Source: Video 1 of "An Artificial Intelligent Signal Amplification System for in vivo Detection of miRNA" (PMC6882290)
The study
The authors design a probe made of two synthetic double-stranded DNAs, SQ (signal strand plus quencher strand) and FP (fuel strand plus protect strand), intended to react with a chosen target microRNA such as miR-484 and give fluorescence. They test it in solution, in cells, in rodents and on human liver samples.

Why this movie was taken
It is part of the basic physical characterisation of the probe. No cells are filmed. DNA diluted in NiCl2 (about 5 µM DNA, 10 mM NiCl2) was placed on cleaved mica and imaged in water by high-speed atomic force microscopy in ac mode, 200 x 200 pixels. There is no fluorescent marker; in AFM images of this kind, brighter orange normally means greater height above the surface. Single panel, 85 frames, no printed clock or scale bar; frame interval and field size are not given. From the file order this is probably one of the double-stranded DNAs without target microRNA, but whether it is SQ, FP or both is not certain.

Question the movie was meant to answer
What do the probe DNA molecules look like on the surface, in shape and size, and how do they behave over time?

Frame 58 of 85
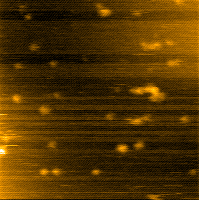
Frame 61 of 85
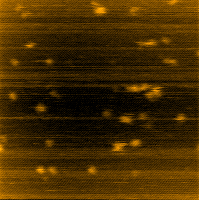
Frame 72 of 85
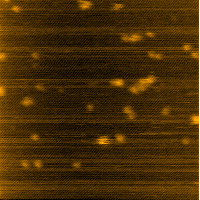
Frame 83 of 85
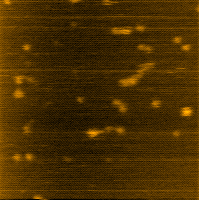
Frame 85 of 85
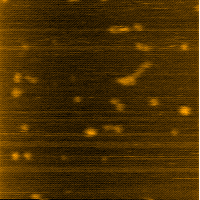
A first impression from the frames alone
A lobed DNA assembly breaks at one joint, then unfolds into a long, thin-armed rod that folds back and re-extends. Seen: the straight arm parts from its end piece. The rest becomes a short tilted rod, opens, and from about frame 75 reaches out as a thin arm. The arm frays into streaks around frame 80 and is smooth again in frames 82-85. Established: short duplexes can stack end to end or pair through exposed strands, and other DNA blocks on mica join by blunt-end stacking. Inference: separable units slide from side-by-side to end-to-end contact around flexible joints. If this also happens in solution, SQ or FP could self-associate without target microRNA. The arm reaches the same extended direction again, which favours a real joint over one accidental tip drag.

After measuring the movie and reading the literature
A DNA clump snaps, then unfolds and flexes
In one atomic force movie of a short synthetic DNA probe on mica, one clump out of about 17 bodies in view loses an end piece, opens into a bent rod perhaps 50 nm long and twice shortens and re-extends at nearly constant volume; whether the scanning tip caused this could not be tested.

What could not be tested comes first: the cause. There is no retrace image, force series or rotated scan, so tip action and free motion cannot be separated.

The supplement captions the movie as the SQ duplex alone in buffer, although the Methods describe a sample with all components. SQ has 22 base pairs and a five-base overhang, and the paper gives its DNAs as about 10 nm long. Most bodies are compact spots. One, of about 17 in view, is not.

Until frame 67 it is a bent clump. At frames 68-69 its left end separates. The remainder is 23 px long at frame 69, opens through a loop at frames 73-74 and reaches 47 px at 77. It shortens to 32 px at 78, extends to 42 at 79, frays at 80, reaches 45 at 82-83, shortens to 36 at 84 and ends at 44. Its volume over these 17 frames has a CV of 5.4% and no correlation with length. The observation is real: the same material changes shape, with two shortenings each followed by re-extension.

Some measurements count against a tidy story. Volume falls about 17% across the break. My drift estimate was too small; the spots themselves move about -0.7 and -0.9 px per frame together, which still cannot fold one body, but the fixed-position reference volumes failed, so the 5.4% has no neighbour control. Two neighbours also change shape.

The arm has roughly the cross-section of a single spot, the base is about 1.3-2 times higher, and the rod holds about five to six spot volumes. At a scale borrowed from Video 2 and Fig 2F it is about 50 nm long. Several joined SQ units fit; one longer coiled DNA fits almost as well.

Tip help is inferred. One scan line at twice the normal height crosses the detached end piece in frame 76, and the piece is gone in 77. That is one event, and it concerns the piece's loss, not the break or the unfolding. Streaks at moving ends are compatible with it, and tips can disrupt stronger bonds. The oblique axis in 14 of 16 frames favours a true flexible joint.

No clear repeat was seen by eye in 2 of 2 comparable movies, FP and mixture, and there is no second SQ movie. The paper does not report it; its SQ area histogram only shows a sparse tail. Rearrangement and loss of stacked DNA units under high-speed AFM are known for origami. What remains new is a single example in a short probe. Claims about solution behaviour or the assay are untested; SQ alone at lower force with retrace, and a native gel with Ni2+, would test them.

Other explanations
(1) One longer DNA or other flexible contaminant uncoiling (about 25%). For: continuous, loops and reopens, constant volume. Against: each strand is given as >99% pure by mass spectrometry and other bodies are mostly short; the image cannot separate this from joined units. (2) Equilibrium end-to-end SQ chain, as the first reader suggests (about 15%). For: thin arm like a single spot, oblique and repeatable direction. Against: 1 body, 0 of 2 other movies; overhang CCTGA is not self-complementary and the other end carries Cy5 and BHQ2 (sequences; labelling of the AFM sample not stated). (3) Mainly an imaging artefact such as double tip, drift shear or parachuting (about 10%). Against: drift is uniform across spots and many neighbours look unchanged. For: two neighbours also change, the true drift is larger than my estimate, and there are no retrace images.

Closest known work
Nearest opened: PMC4560778, blunt-end-stacked DNA origami joining, reorganising and losing monomers under HS-AFM; same kind of reversible multi-unit DNA rearrangement, but large designed units on a lipid bilayer. PMC7496922 (opened): HS-AFM tips disrupt even streptavidin-biotin on DNA origami, dependent on line rate and set point; same kind of tip-caused loss, no chain unfolding. PMC9268156 (not opened; abstract): rearrangement of origami assemblies on a bilayer. Left as new: only one example in a short 22-27 nt probe duplex on bare mica; no paper on that was found by title and abstract search.

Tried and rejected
Drift as the cause of the shape change: rejected because spots across the field shift together; my phase-correlation values underestimate that shift. Reference-volume control at fixed positions: failed, spots lost. Gain or loss of material during extension: not supported, CV 5.4% and correlation -0.14; across the break a 17% drop remains unexplained. Arm as a fast-axis smear: not supported in 14 of 16 frames. Automatic rod search in Videos 2 and 3: unreliable, replaced by eye. Overhang self-pairing: CCTGA is not self-complementary; the repeated CTGA in the Q strand is only a lead. One drift script failed and was rerun.

